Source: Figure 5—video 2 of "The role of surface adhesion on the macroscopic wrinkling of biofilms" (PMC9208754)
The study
The authors grow biofilms of the bacterium Pseudomonas aeruginosa PAO1 (wild type) in PDMS-on-glass microfluidic channels under a steady flow of dilute tryptone broth at 25 °C. They study how the biofilm's wrinkles, which they also call channels, develop, and test the part played by growth and by adhesion to the surface.

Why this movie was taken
It is one of a pair of close-ups used to look at bacteria inside the biofilm channels at different speeds of the liquid surrounding the biofilm. The printed label, 0 mm/s, is the surrounding flow speed, here no flow; the companion movie has flow at 11.1 mm/s. It is a single grey-scale panel with no fluorescent marker, so grey levels are transmitted-light contrast. The methods describe high-speed brightfield imaging at 2000 frames per second for the swimming-speed analysis, but the time between frames in this file is not stated and no clock is printed. Scale bar 5 µm.

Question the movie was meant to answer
With no liquid flowing around the biofilm, is there movement in this region, and if so what is it like in speed and direction?

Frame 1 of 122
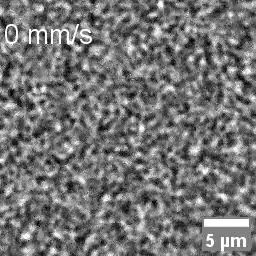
Pseudomonas aeruginosa builds this biofilm as rod-shaped cells, typically about 0.5–0.8 µm wide and 1.5–3 µm long, held in a secreted matrix of polysaccharides, proteins and extracellular DNA. As the cells divide while attached to a confining surface, growth can put the film under compression until it buckles into wrinkles. Where it lifts off the surface, a wrinkle can enclose a liquid-filled channel. Cells freed from the matrix in such a space could swim with their single polar flagellum, while matrix-bound cells would at most jiggle in place.

With the surrounding liquid stopped, the experiment removes external flow as a driver. Swimming should then appear as individual paths in many directions, Brownian motion as small undirected jitter, and any residual flow or film deformation as shared drift.

At this moment the region appears crowded with material throughout: refractile grains, many a little under 1 µm across, fill the field without an obvious gap or common alignment. That size fits cell widths or rods seen end-on, but overlapping and defocused cells also contribute, so a grain need not be one bacterium. Few clear rod outlines can be followed, and a single frame cannot show whether these cells are swimming or trapped.

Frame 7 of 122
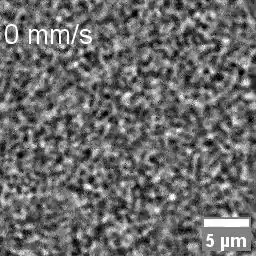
The material in this region is rearranging with the surrounding liquid stopped, which argues against most of it being cells locked in a rigid matrix. Apart from the first two frames, which are the same image repeated, each frame brings a largely new arrangement. Some of the pattern does carry over: the correlation with the next frame is about 0.3 along the two flanks of the region but only 0.15 in the middle, and it roughly halves or worse again one frame later. Crowding stays about the same and no gap opens, so the population seems to be mixing rather than leaving.

What survives stays in place instead of moving off together, so no shared drift is detected. Loose cells in the liquid inside a channel, swimming with their flagella or jostled by Brownian motion, would probably do this, with slower cells toward the flanks, perhaps near matrix or a wall. A compact dark body about 1 µm across, perhaps a cell seen nearly end-on, stands out in one frame and cannot be found in the next. Without the frame interval no speed follows.

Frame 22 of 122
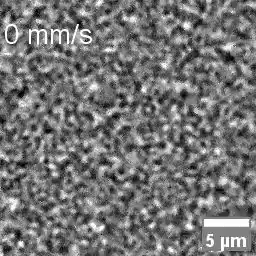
The loose cells, if they make these grains, keep mixing at a steady rate, and faster in the middle of the region than along its flanks. In the middle the pattern is almost gone after two frames (correlation 0.15, then 0.03); along the flanks 0.3–0.4 survives one frame and a trace lasts longer. Camera noise alone would renew every part equally, so part of this difference should be real movement. Probably the middle holds freer cells and the flanks hold cells slowed by matrix, by a wall or by crowding, although a difference in depth or focus could contribute.

Crowding stays even and no streaming direction emerges. The turnover does not weaken, as motion left over from stopped flow might, so an internal source such as flagellar swimming remains the likelier driver. In other work PAO1 swims at about 24 µm per second in open liquid (PMC7820011). At 2000 frames per second such a cell would move only about 0.01 µm per frame, too little to renew grains just under 1 µm, so these frames are probably spaced further apart. Slow Brownian mixing remains possible.

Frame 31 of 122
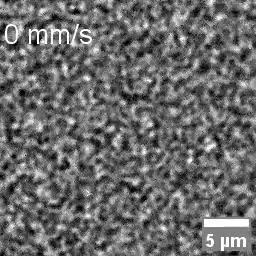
The loose bacteria, if they make these grains, show no new behaviour: crowding stays even, no gap or stream forms, and turnover neither slows nor speeds up appreciably. The contrast between zones persists, with a correlation of 0.3–0.4 from one frame to the next along the flanks and about 0.2 in the middle. A population stirred continuously from within would look like this, whereas motion left over from stopped flow should fade, although without a frame interval this stretch may be too brief to show that.

Much of the fine pattern is lost within a frame. If that comes from cells moving sideways, it means shifts of roughly half a micrometre. A PAO1 cell swimming at about 24 µm per second (PMC7820011) would need some 20 milliseconds; Brownian drift of a free cell this size would probably need a tenth of a second or more. Swimming is therefore favoured only if the interval is short. A few bodies keep their place for four to six frames, so a minority of cells is probably slow or briefly held. Speed remains unread, and no shared direction appears.

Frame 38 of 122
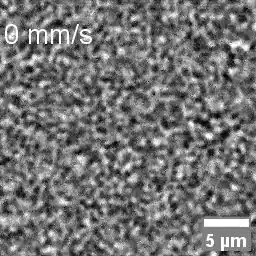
The loose bacteria, if they make these grains, show no new behaviour with the outside liquid stopped. The middle of the region still loses most of its pattern within a frame (correlation about 0.2) while the flanks keep 0.3–0.4. Crowding stays even and no stream forms. A few dark, elongated bodies about 2–3 µm long appear together in one frame, the right length for rods lying side-on, but so crowded a grain pattern makes such shapes by chance. Elsewhere several compact bodies, mostly along the flanks, stay within a few tenths of a micrometre for four or five frames. These are better candidates for cells that move slowly or are briefly held by matrix.

The turnover has kept the same pace since the start. Because part of the pattern does survive each frame, a clear slowing would have shown as rising persistence, so fading leftover flow becomes a less likely driver. Flagellar swimming and Brownian motion both remain possible, and their speed stays unread.

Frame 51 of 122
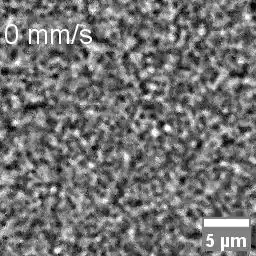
The bacteria in this region are still being rearranged with the outside liquid stopped, fastest in the middle (correlation with the next frame 0.17) and more slowly along the flanks (0.3–0.4). Crowding stays even and no gap or stream opens. Short bodies about 2 µm long and under 1 µm wide, the size of a *P. aeruginosa* rod lying side-on, appear singly and tilt in different directions. They could be cells passing through focus, but rod-like shapes of this size are no commoner here than in a random pattern of the same grain, so a single sighting says little about how cells lie.

The texture as a whole has no common alignment, so a flow-aligned population is not supported, although orientation alone does not show direction of travel. Along one flank a few compact dark bodies keep their place for four to six frames, probably cells slowed or held near matrix. Two bright spots about 1.4 µm apart also appear together, far too abruptly to be cell division.

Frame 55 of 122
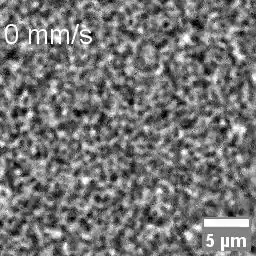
The bacteria in this region still mix without external flow, but not every body is replaced at the same rate. Between the last two frames, a bright, tilted body 2–3 µm long and about 0.9 µm wide, the size of a rod lying side-on, keeps its place to within about 0.4 µm and nearly its tilt. A bright patch about 8 µm away also stays within a few tenths of a micrometre, while most grains around both are rearranged. Both lie along a flank of the region, where the pattern has been turning over more slowly throughout. They are probably slower cells, perhaps briefly lodged in matrix or against a surface, beside freer neighbours. Neither can be traced further back.

Two bodies holding still also argue against a uniform drift of the whole film or liquid, and suggest independent motion, as expected from swimming or Brownian jostling. No swimmer can be followed, so speed and direction stay unread. A pale, dark-rimmed disc about 2 µm across also appears in one frame, possibly a defocused cell.

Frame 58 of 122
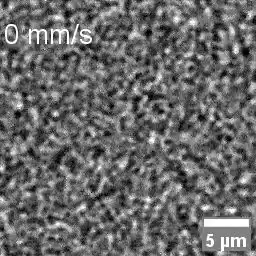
One bacterium probably stays put while its neighbours keep mixing without external flow. The tilted, rod-sized body noted earlier holds its place within a few tenths of a micrometre for two more frames, staying 2.6–2.9 µm long, about 0.9 µm wide and at the same tilt, while many grains around it are replaced. In the latest frame, a shorter, more upright bright body about 1.3 µm long sits there. It could be the same cell pivoting or tipping out of focus, perhaps while lodged in matrix or tethered to a surface, or a different cell.

This strengthens the case for slow cells along the flank beside freer ones in the middle. The companion patch 8 µm away is gone one frame later, so it was held more briefly or passed through focus. A dark spot ringed by pale and dark bands, about 3 µm across overall, also appears for one frame, possibly a cell away from focus. No free cell can be followed, so swimming and Brownian motion remain unseparated, and speed and direction unread.

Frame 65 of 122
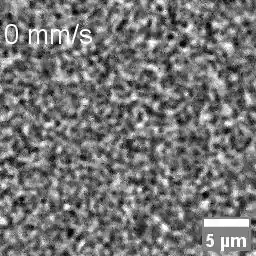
The bacteria keep rearranging without external flow, and the cell that seemed held in place is lost. At its site nothing matches one frame after the short upright body, and bright grains that appear there later differ in shape and tilt. Its fixed length, width and tilt over four frames make chance resemblance unlikely, so it was probably a cell lodged in matrix or tethered to a surface that then let go, tipped or left focus. Any hold lasted only a few frames.

It was not unique: in this stretch several other bright bodies, along the flanks and also inside the region, keep their place within a few tenths of a micrometre for four or five frames before vanishing. Other rod-sized shapes, including a tilted one about 3 µm long, appear for a single frame and may be chance overlaps. Crowding stays even and no common heading emerges. Cells alternating between brief holds and quick displacement would probably look like this, but the frames give no speed.

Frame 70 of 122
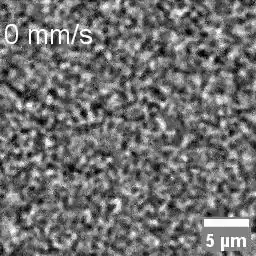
The bacteria, if they make these grains, show no new behaviour with the outside liquid stopped. The pattern is still remade faster in the middle of the region (correlation with the next frame about 0.2) than along its flanks (0.3–0.4); crowding stays even, and no gap, stream or shared shift appears. The latest frame holds two dark streaks about 3–4 µm long, lying at different tilts, and a bright, slightly bent body about 2 µm long. The bright one is rod-sized; the streaks could be long cells, two cells end to end, or chance overlaps. None has a match one frame earlier, so they show neither growth nor a swimming path.

My earlier estimate of half a micrometre or more per frame assumed that each grain is roughly one cell moving sideways. In a thick layer, where light passes through many overlapping cells, smaller movements at several depths could probably remake the pattern too. That weakens any inference about speed and leaves swimming and Brownian jostling unseparated.

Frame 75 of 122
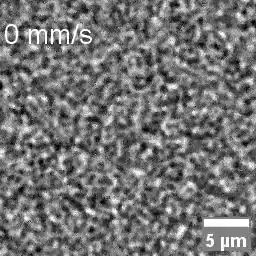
The bacteria, if they make these grains, show no new behaviour without external flow. The middle of the region now renews its pattern almost completely from frame to frame (correlation about 0.1), while the flanks keep 0.3–0.4; the dip in the middle is small. Crowding stays even, and no gap, stream or shared shift appears. The dark streaks and the bent, rod-sized body noted last time have no recognisable successor one frame later. If they were cells, they moved, tipped or left focus at once; chance overlap explains them equally well, so they say nothing about cell length or attachment.

The latest frame contains a small pale ring and a dark arc, each about 2 µm across. These could be defocused cells or overlaps between cells at different depths, but neither lasts from the frame before. Because flanks and middle differ while looking equally grainy, camera noise cannot account for all the renewal. Loose cells swimming or jostling remain the likely source, and no single path can be followed.

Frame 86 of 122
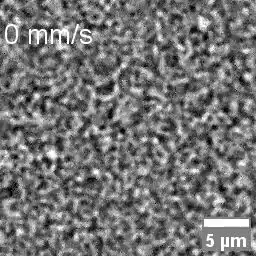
The bacteria, if they make these grains, keep rearranging without external flow, again fastest in the middle (correlation with the next frame 0.16) and slower along the flanks (0.3–0.4). Crowding stays even, and no gap, stream or shared shift opens. In the latest frame, a dark body about 2 µm long has a bright curved rim, and two compact bright spots a little over 1 µm across lie far apart. They could be defocused cells, cells near focus or overlaps at different depths; the dark body has no clear precursor two frames earlier, so it does not mark a lasting cluster or pocket.

One bright grain may survive between two consecutive frames, displaced by about half a micrometre. That single step is weak evidence, but other bodies hold their place to within a few tenths of a micrometre for four to six frames, among them a dark one near one flank that creeps roughly 0.9 µm over six frames. So a minority of cells probably moves slowly or is briefly held among faster ones. Swimming and Brownian jostling remain unseparated, and speed unread.

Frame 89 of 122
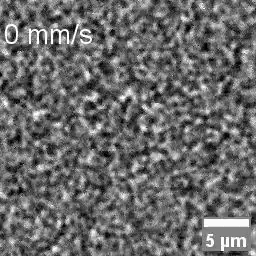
The bacteria, if they make these grains, go on rearranging without external flow, and nothing new begins. The dark body and compact bright spots noted last time have no counterpart one frame later, so they were at most cells caught briefly near focus, not a cluster held in matrix.

In a single intermediate frame, a dark and a pale bar, each about 2 µm long, lie side by side at the same tilt. They could be two neighbouring rods, or one slightly defocused cell with a dark and a bright flank. A dark streak about 4–5 µm long appears in the same frame, too long for a typical single cell, so probably cells in line or chance overlap. All are gone by the next frame.

Crowding stays even and no shared shift shows. About 0.2 of the pattern in the middle and 0.25–0.3 along the flanks, measured as correlation, still carries to the next frame. This fits loose cells swimming or jostling at several depths, slower toward the flanks, but speed and direction remain unread.

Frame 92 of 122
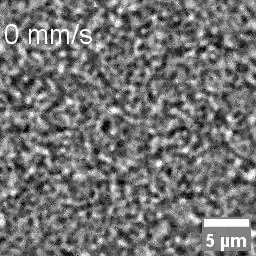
The bacteria, if they make these grains, keep rearranging without external flow, and nothing new begins: the middle of the region keeps little of its pattern from one frame to the next (correlation about 0.2), the flanks about 0.35, while crowding stays even and no gap, stream or shared shift appears.

For one frame, a pale streak about 4 µm long lies beside a roughly parallel dark one. This repeats the paired bars noted last time at greater length, so it may be rods in line, slightly defocused, or chance overlap. A dark body about 2.5 µm long, tilted quite differently, appears nearby in that frame. Neither has a successor one frame later, and shapes like these also arise in a random pattern of the same grain, so they do not establish how cells lie.

The latest frame adds a compact dark body about 1 by 1.5 µm, possibly a rod tipped toward the viewer, with no clear precursor. Loose cells moving and turning at several depths could produce such brief appearances, but swimming and Brownian jostling remain unseparated, with speed and direction unread.

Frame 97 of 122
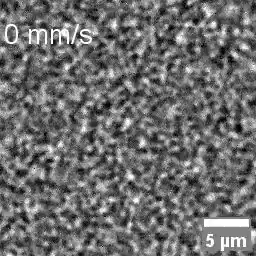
The bacteria, if they make these grains, keep rearranging without external flow and show no new behaviour. Most of the middle is renewed from one frame to the next (correlation 0.17) while the flanks keep 0.3–0.4, and crowding stays even. The compact dark body noted last time is gone one frame later, so if it was a tipped cell, it was not held in place by matrix. Other bodies do stay: two bright ones close to one flank and a few inside the region keep their place within a few tenths of a micrometre for four or five frames, probably slower or briefly held cells.

Two round bright bodies about 1 µm across appear roughly 8 µm apart for one frame, possibly cells end-on near focus. Two frames later, part of the region holds several short bars at similar tilts. The likeness is gone in the next frame and is probably chance, so it does not indicate a stream.

The surviving part of the pattern stays where it was, so a drift of the whole population is not supported. Swimming and Brownian jostling remain unseparated.

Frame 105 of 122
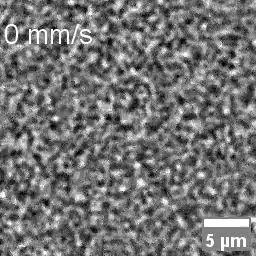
The bacteria, if they make these grains, keep rearranging without external flow. In the middle little carries over between consecutive frames (correlation 0.18), along the flanks about twice as much, and crowding stays even with no gap or stream.

A straight, tilted pale body about 2 µm long, the size of a rod lying side-on, appears in one frame and has no match in the next. A dark body along one flank instead keeps its place for five frames, moving less than about half a micrometre overall, probably a cell slowed or held there. The latest frame holds nested pale and dark arcs, about 4–5 µm across, around a common centre. They are too large to outline a single cell, and may be diffraction rings from one well out of focus, though aligned grains could mimic them. No matching set of arcs is present one frame earlier, so they do not mark a lasting pocket.

If they are rings, cells lie at several depths, so movement toward or away from focus could help remake the pattern. Swimming and Brownian jostling remain unseparated, and speed and direction unread.

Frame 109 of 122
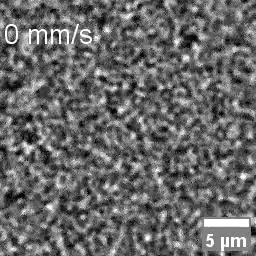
The bacteria, if they make these grains, still rearrange without external flow, but one or two dark bodies outlast their surroundings. A compact dark body about 1.8 µm long and 0.7 µm wide, the size of a short rod, lies near one flank in one frame; in the next, a similar, broader body lies about 0.4 µm away, turned to a different tilt. A fainter dark streak occupies nearly the same place one frame before. If these are one cell, it is probably pivoting or tipping while it moves slowly among faster neighbours. A second dark patch, roughly 20 µm away, also recurs with a small offset.

Both fit the wider pattern that more survives along the flanks (correlation with the next frame 0.3–0.4) than in the middle (0.13). Equally dark bodies between them have no match, so a shared drift of the layer is not supported; chance still cannot be excluded for any one pair. The nested arcs vanish within one frame, so a single defocused cell lingering there is unlikely. Swimming and Brownian jostling remain unseparated, and without a frame interval even this small offset gives no speed.

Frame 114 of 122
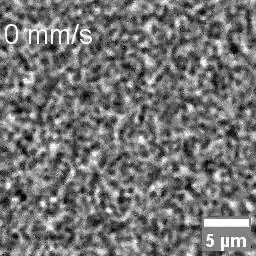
The bacteria, if they make these grains, keep rearranging without external flow and show no new behaviour. The two dark bodies that outlasted their surroundings have no match one frame later, so if one was a slowly pivoting cell, it moved off, tipped or left focus within about three frames. The flanks keep more of their pattern (correlation with the next frame 0.3–0.4) than the middle (about 0.2), as before.

A pale disc about 2 µm across and, later, a tilted bright body of rod length each appear for a single frame, as cells crossing focus might. In the last two frames, compact dark spots recur near their earlier places along both flanks, displaced by about 0.3 µm to more than half a micrometre. If these are real cells, their unequal steps suggest individual movement rather than a rigid shift of the layer.

Large pale arcs in the latest frame, several micrometres across, may be cells well out of focus or chance alignments. Swimming and Brownian jostling remain unseparated, with speed and direction unread.

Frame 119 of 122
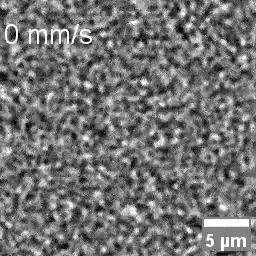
The bacteria, if they make these grains, are still being rearranged without external flow as the recording nears its end. Each frame renews most of the pattern in the middle (correlation 0.19 with the next frame) and less along the flanks (about 0.34), while crowding stays even and no gap or stream forms. Of the dark spots noted last time, the clearest, on one flank, has a fainter counterpart about a quarter of a micrometre away one frame later, so individual movement by a slow cell remains possible. Others are not traceable with confidence.

A pale bar about 2.5 µm long, the size of a rod lying side-on, appears for one frame near a bright crescent about 2 µm across. The latest frame has two small pale rings with darker centres, each about 2 µm across, and a dark streak about 3 µm long. These may be cells slightly out of focus and a long rod, or chance overlaps; none has a clear precursor. Loose cells at several depths fit, but swimming and Brownian jostling stay unseparated, and speed is unread.

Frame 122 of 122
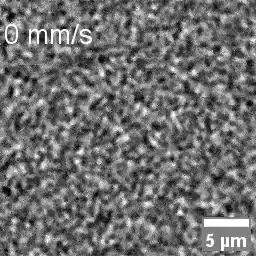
The bacteria, if they make these grains, are still rearranging without external flow when the recording ends, with no gap, stream or detectable shared shift. The pale rings and dark streak noted last time are gone one frame later. A ring about 2 µm across and a tilted bright body about 2.5 µm long then appear for a single frame. The last frame has a dark and a bright rod-sized body at clearly different tilts, though such shapes can also arise by chance overlap.

Over the whole movie, change persists without imposed flow and its pace does not alter, so an internal source, probably flagellar swimming in the enclosed liquid, remains plausible; Brownian jostling is not excluded. The middle stays faster than the two flanks in every frame-to-frame comparison, and some bodies hold their place for four to six frames, more often along the flanks. Probably freer cells fill the middle and slower or matrix-held ones line the flanks. A faint fixed texture also underlies the motion, perhaps matrix or bound cells; background subtraction, if used, would hide more. No free swimmer was followed, so speed is unread.

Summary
*Pseudomonas aeruginosa* grows here as a biofilm of rods held in secreted matrix. From the background study, growth and surface adhesion shape its wrinkles, which can form channels. Rods freed from matrix in a channel's liquid could swim with their polar flagellum, while bound cells would barely move.

No clock or interval is given, so times are frame numbers. With external flow stopped, the region is crowded with grains near cell width at frame 1. Apart from frames 1 and 2, which repeat one image, most of the pattern is remade from frame to frame through frame 122, at an unchanging pace. Turnover is uneven: the correlation with the next frame averages 0.17 in the middle of the region but 0.32–0.37 along its two flanks. Crowding stays even and no gap or stream opens. A minority of bodies hold their place for four to six frames, nearly half of them on the flanks; the clearest is a rod 2–3 µm long and about 0.9 µm wide at frames 54–57, lost by frame 59. Swimming is plausible; Brownian jostling is not excluded.

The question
Yes, something moves without surrounding flow. Frame-to-frame renewal that differs between middle and flanks, and that leaves larger features (1–2 µm) longer-lived than small ones, is not what camera noise alone would give, although noise may add to it. Direction: none shared. The part of the pattern that survives a frame stays in place, with an average drift of bodies that could be followed of about 0.01 µm per frame, indistinguishable from zero, so neither a stream nor a steady shift of the film is detected. Motion is individual and disordered. Speed cannot be given in µm per second without the frame interval. If renewal reflects sideways shifts of about half a micrometre, PAO1 swimming at about 24 µm per second (PMC7820011) would need some 20 ms. In the 11.1 mm/s companion movie the same faster middle and slower flanks appear, the pattern persists slightly more, and again no shared shift is found; if the frame interval is the same, surrounding flow neither drives nor speeds the motion here.

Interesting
First, turnover persists from frame 3 to 122 without slowing, and strong outside flow does not raise it. Cells may therefore keep the channel contents stirred themselves, sheltered from the flow outside. Confidence is moderate for an internal source, low for flagella in particular. Comparing wild type with non-flagellated, paralysed-flagellum and killed cells at a known frame rate would separate swimming from Brownian motion.

Second, the middle is faster than the flanks, in this movie and its companion. The flanks may be channel margins where matrix slows cells. In other *P. aeruginosa* biofilms, swimming cells occupy a cavity poor in the matrix polysaccharide Psl, inside an immobile, Psl-rich wall (PMC2654510). Confidence is moderate for the difference, low for the cause, since depth and focus could also vary. Matrix staining and tracked beads across the channel would test it.

Third, some bodies stay for a few frames and then vanish, far more often than chance matching of shuffled frames gives. Cells may alternate between brief holds and release, or drift in and out of focus. Confidence is moderate that the holds are real, low for the reason. Rod-like shapes and rings seen for one frame, in contrast, are no guide to how cells lie, because rod-like shapes are as common in a random pattern of the same grain. Fast confocal imaging of sparsely labelled cells would show individual paths, tilts and depth.

